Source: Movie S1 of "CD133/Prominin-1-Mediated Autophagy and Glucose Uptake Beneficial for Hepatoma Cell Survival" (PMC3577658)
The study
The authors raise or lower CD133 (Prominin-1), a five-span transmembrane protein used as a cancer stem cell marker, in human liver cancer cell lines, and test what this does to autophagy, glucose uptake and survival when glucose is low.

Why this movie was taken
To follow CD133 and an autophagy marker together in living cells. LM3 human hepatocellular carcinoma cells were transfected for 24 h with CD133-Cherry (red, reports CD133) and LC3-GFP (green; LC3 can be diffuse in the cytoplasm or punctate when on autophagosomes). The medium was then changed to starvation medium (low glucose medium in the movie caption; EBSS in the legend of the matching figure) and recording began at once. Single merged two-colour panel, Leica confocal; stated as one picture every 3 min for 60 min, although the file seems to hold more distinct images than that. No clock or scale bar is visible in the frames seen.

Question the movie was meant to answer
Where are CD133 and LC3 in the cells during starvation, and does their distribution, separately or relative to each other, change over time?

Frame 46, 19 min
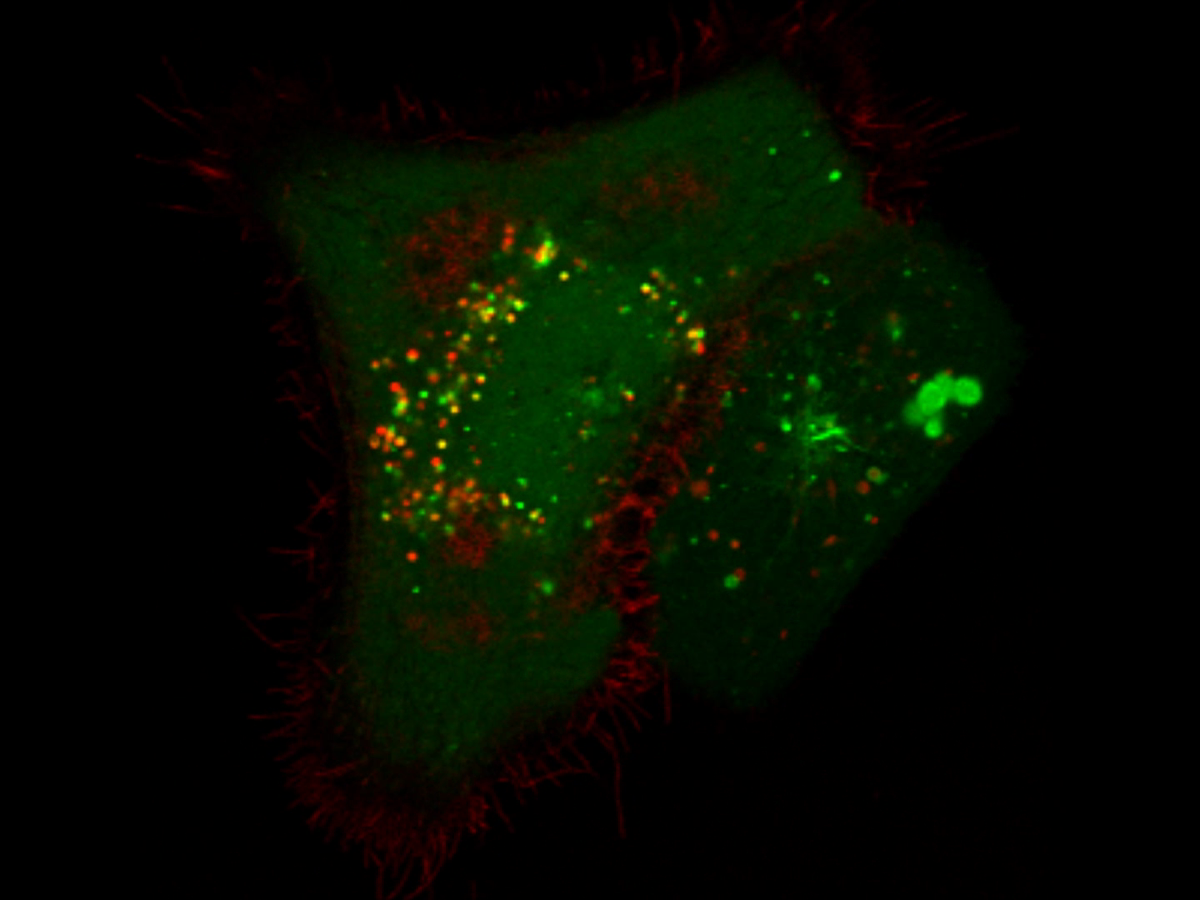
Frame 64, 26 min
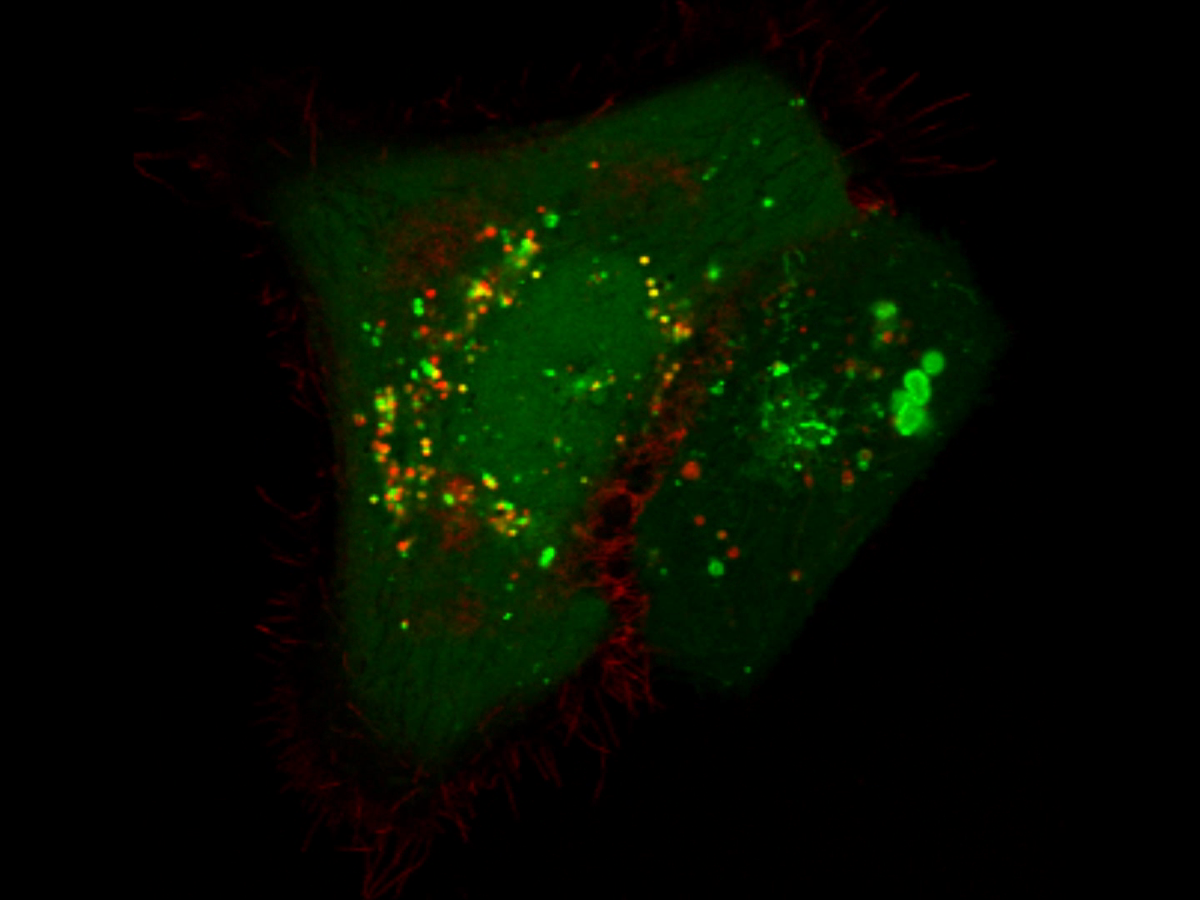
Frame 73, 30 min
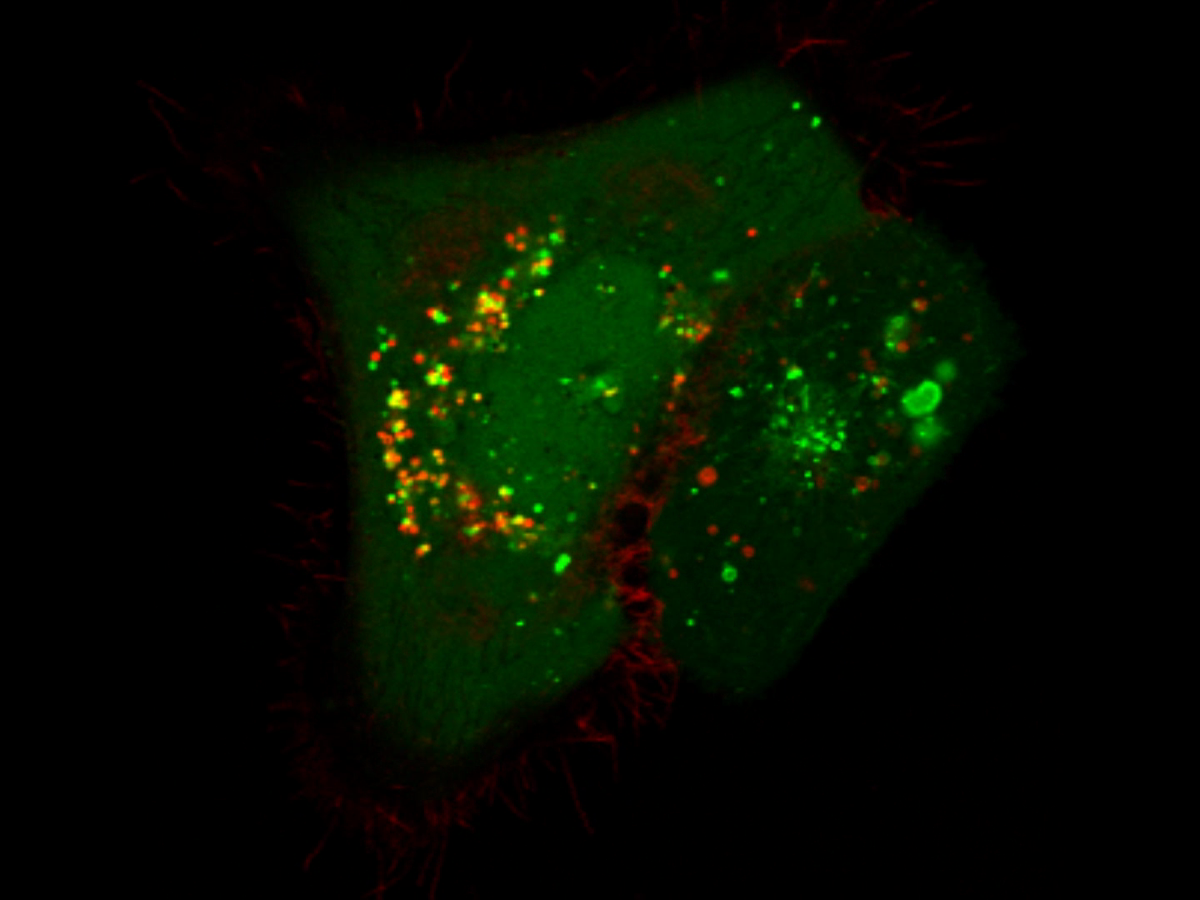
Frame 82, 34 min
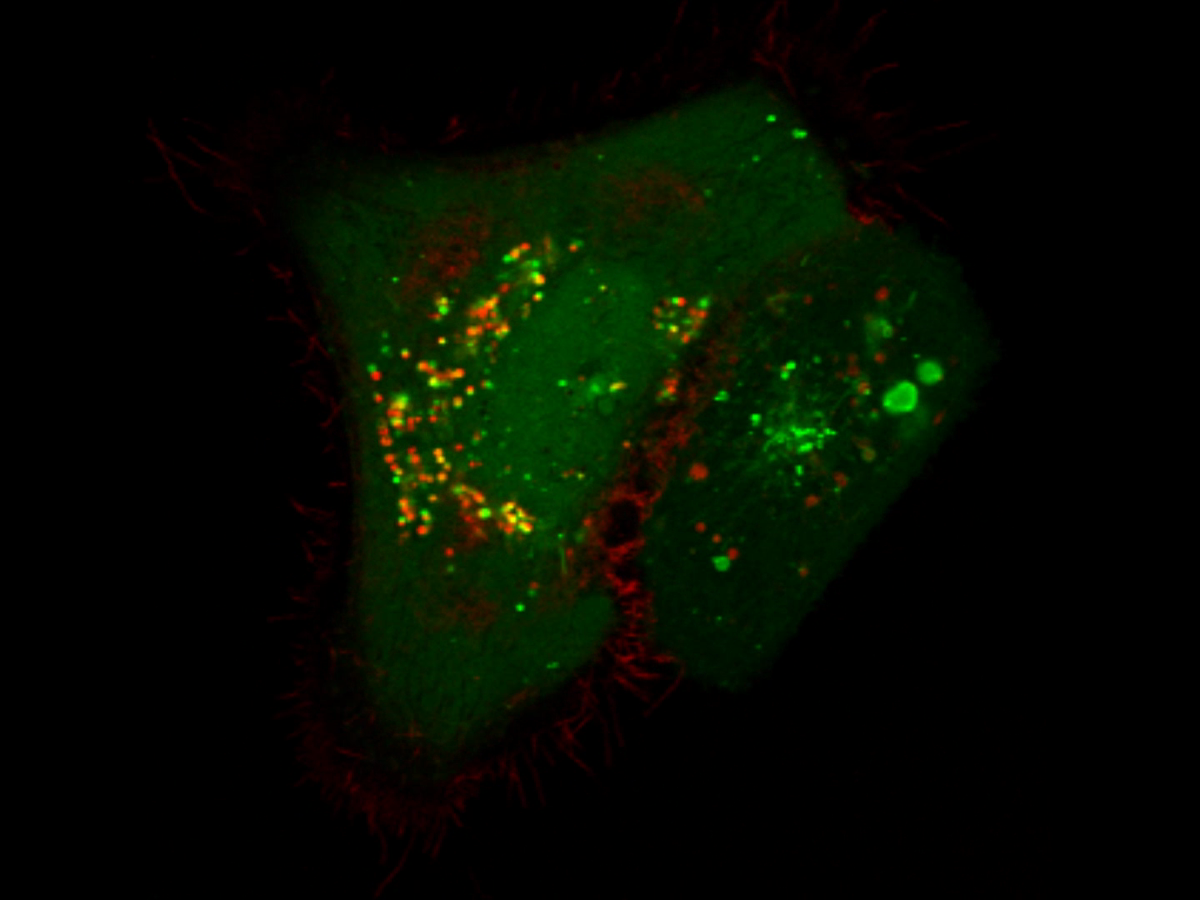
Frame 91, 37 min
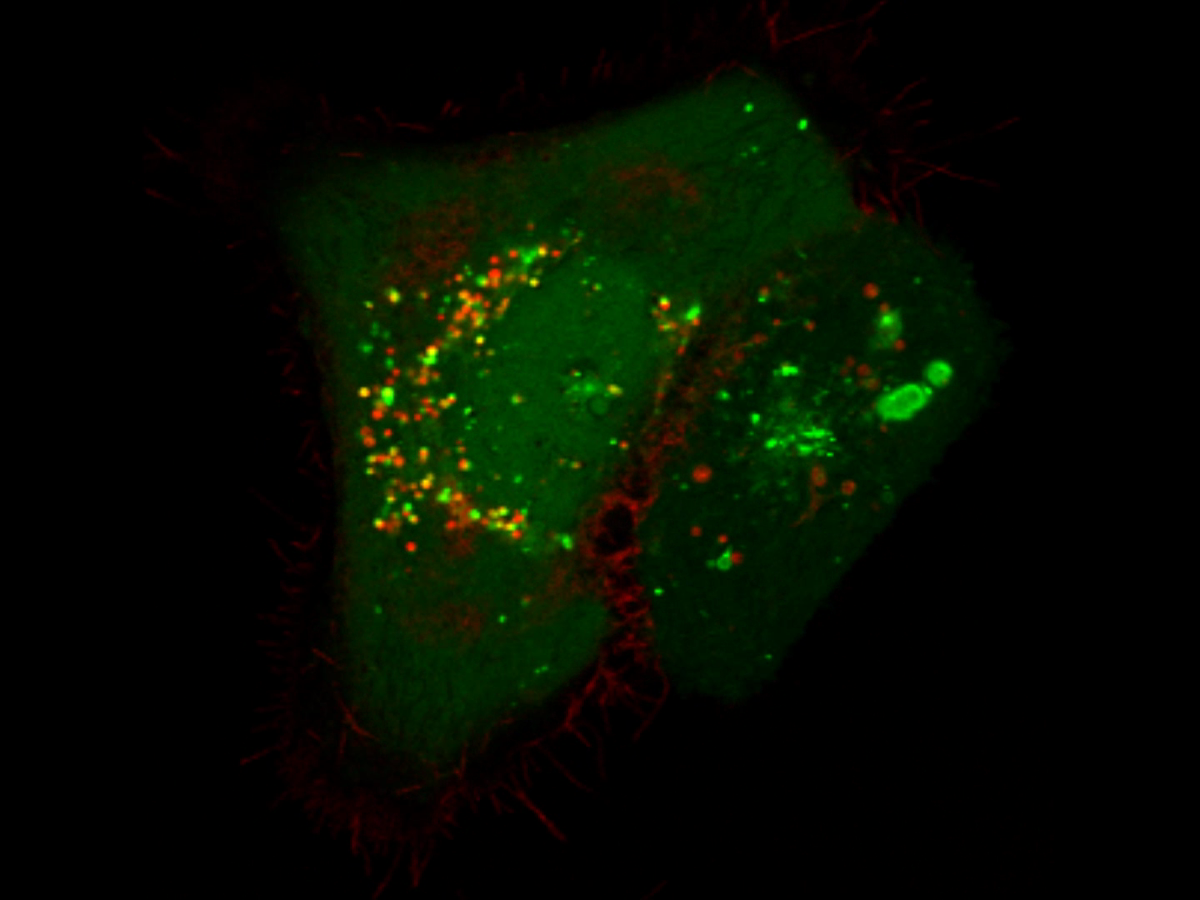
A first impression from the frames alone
LC3 membranes form a radial star of rods and long branched tubules that comes and goes within the hour. Seen: rods radiate from one spot at 19 min and become long, curved, branched threads in the next image. They give way to puncta by 26-30 min. Rods or threads are seen again at 34-41, 48 and 56 min, with more puncta-rich views at 45 and 52 min. A faint LC3 focus is already near this spot in the first images, so the site probably predates the star. Established: LC3 is usually read as diffuse or punctate, and autophagic lysosome reformation makes tubules after much longer starvation. Inference: motors may repeatedly pull tubules from an LC3-bearing compartment and these may break up; early lysosome reformation or LC3 on recycling tubules would both fit. Caveat: several tubule-rich images (19-22, 48, 56 min) coincide with signs of a lower optical plane and puncta-rich ones (15, 52 min) with a higher plane, so the apparent cycling may partly be focus.

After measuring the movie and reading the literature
LC3 star with tubules in one starved cell
In one of the two liver cancer cells filmed, the autophagy marker LC3 gathered on large vacuoles and a central cluster that, in one of 17 images, bore long forked threads; LC3 tubules like these are already known after lysosome damage, but the cause here was not tested.

What cannot be settled comes first. This is one cell of two, in one movie, in a single plane, with 17 different images. There is no marker for lysosomes, recycling endosomes, Golgi or microtubules, no lipidation-defective LC3 and no fed control. The cause is therefore inference.

What is seen is real. The neighbour cell starts with mostly diffuse LC3 and a faint central focus. From the fourth image, LC3 coats large vacuoles and a cluster near that focus. Bright rods radiate in the sixth image, long forked threads in the seventh, and a row of beads lies where a thread had been in the eighth. Central LC3 excess rises from about 40,000 to 227,000-346,000 units.

The claim that the star comes and goes is not established. Line length is near zero before onset, 222-581 px in images 4-15, and 1085-1180 px in the last two; it dips but never returns to baseline. Nor is a single burst shown, since long objects are scored in six images. The filter joins puncta, and the last two images also have most puncta and the sharpest texture. Onset coincides with a plane change that halves the main cell's puncta in both colours. Focus correlations are not significant, but one is borderline with 14 points.

LC3 spots in this cell mostly lack CD133: overlap 0.00-0.12, against 0.36-0.55 in the main cell. The exception is the eighth image, 0.12 against a control of 0.02. If CD133 vesicles are lysosome-bound, as the paper argues, this speaks mildly against early lysosome reformation; lysosomes were not marked here.

The nearest known behaviour is in Cross et al.: LC3 tubules from damaged lysosomes, LAMP1-negative, cut into vesicles and microtubule-dependent. LC3-coated vacuoles beside the star suit that, so single-membrane LC3 conjugation is my leading explanation at about 40%. A trigger was neither applied nor measured. RAB11 tubules, Golgi or STING membranes, lysosome reformation and focus remain possible. Starvation alone gave no LC3 tubules in CHO cells.

The passages read in the source paper mention only CD133/LC3 vesicles; Fig 2C shows this cell without comment and omits the thread image. The other movie has no LC3. What is left as new is the setting, in one cell. LAMP1, galectin-3, RAB11, G120A LC3, bafilomycin, fed and reagent-only controls, in z-stacks, would decide.

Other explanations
(1) Starvation autophagy on a RAB11 recycling compartment, about 20%. FOR: LC3 puncta decorate RAB11A tubules; one central site. AGAINST: large LC3 vacuoles unexplained; CD133, placed in pericentrosomal recycling endosomes by others, is mostly absent from the LC3 spots, though its level in this cell was not calibrated.
(2) Focus change unveiling a structure already there, about 15% as main cause and a probable contributor to onset and to the late rise. AGAINST: shape changes thread to beads between images 7 and 8 with similar sharpness (0.52, 0.51); footprint nearly equal.
(3) LC3 on Golgi or STING membranes after plasmid transfection, about 12%. FOR: perinuclear single-membrane LC3, trans-Golgi LC3. AGAINST: long threads not found in passages read.
(4) Autophagic lysosome reformation, about 10%. FOR: tubules, bead row. AGAINST: onset by 11-22 min (usually later, established knowledge); LC3 mostly off the CD133 vesicles that the paper takes to be lysosome-bound. This is weak, because lysosomes were not marked in this movie.
(5) LC3 along microtubules, about 3%: few threads, changing between images; no G120A control.

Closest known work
Nearest: PMC10561555 (opened, passages), Cross et al. 2023: fast GFP-LC3A tubules from puncta after LLOMe, cut into vesicles, nocodazole-sensitive, LAMP1-negative. Same: LC3 threads from a punctate source, beads afterwards. Differs: damaging drug, MCF10A, 30-s stacks. Left as new: only the setting (a starved, transfected LM3 cell, one central star, LC3 spots mostly without CD133), n = 1 cell.
PMC5632962 (opened, passages): branching LC3 tubules induced by a bacterial toxin, microtubule- and Kif5B-dependent; starvation alone gave none in CHO cells.
PMC13086666 (opened, passages): tubular LC3 in tributyltin CASM.
PMC5896254 (opened, passages): LC3 puncta on RAB11A tubules.
PMC7716379 (opened, passages): perinuclear single-membrane LC3.
PMC11535212 (opened, passages): LC3 on trans-Golgi.
PMC6381095 (opened, passages): pericentrosomal CD133 captures GABARAP and inhibits autophagy.
PMC6697732 (abstract only): autolysosome tubulation in prolonged starvation.

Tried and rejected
A first ridge measure scored edges and noise even in frame 9; a second scored the mask border, about 500 px in every image; replaced by a bordered version with planted lines, which still counts chains of puncta. My first reading, one burst of threads followed by rods increasing with time, is withdrawn: long objects are scored in 6 images and the late rise tracks puncta and sharpness. Neighbour-specific loss of diffuse LC3 rejected: neighbour/main ratio only 0.64-0.67 to 0.57-0.65, both cells dimming together. Red threads in the neighbour were looked at by eye and do not coincide with the green ones. Two searches (DNA transfection; a check, LC3 on microtubules) gave no closer match.

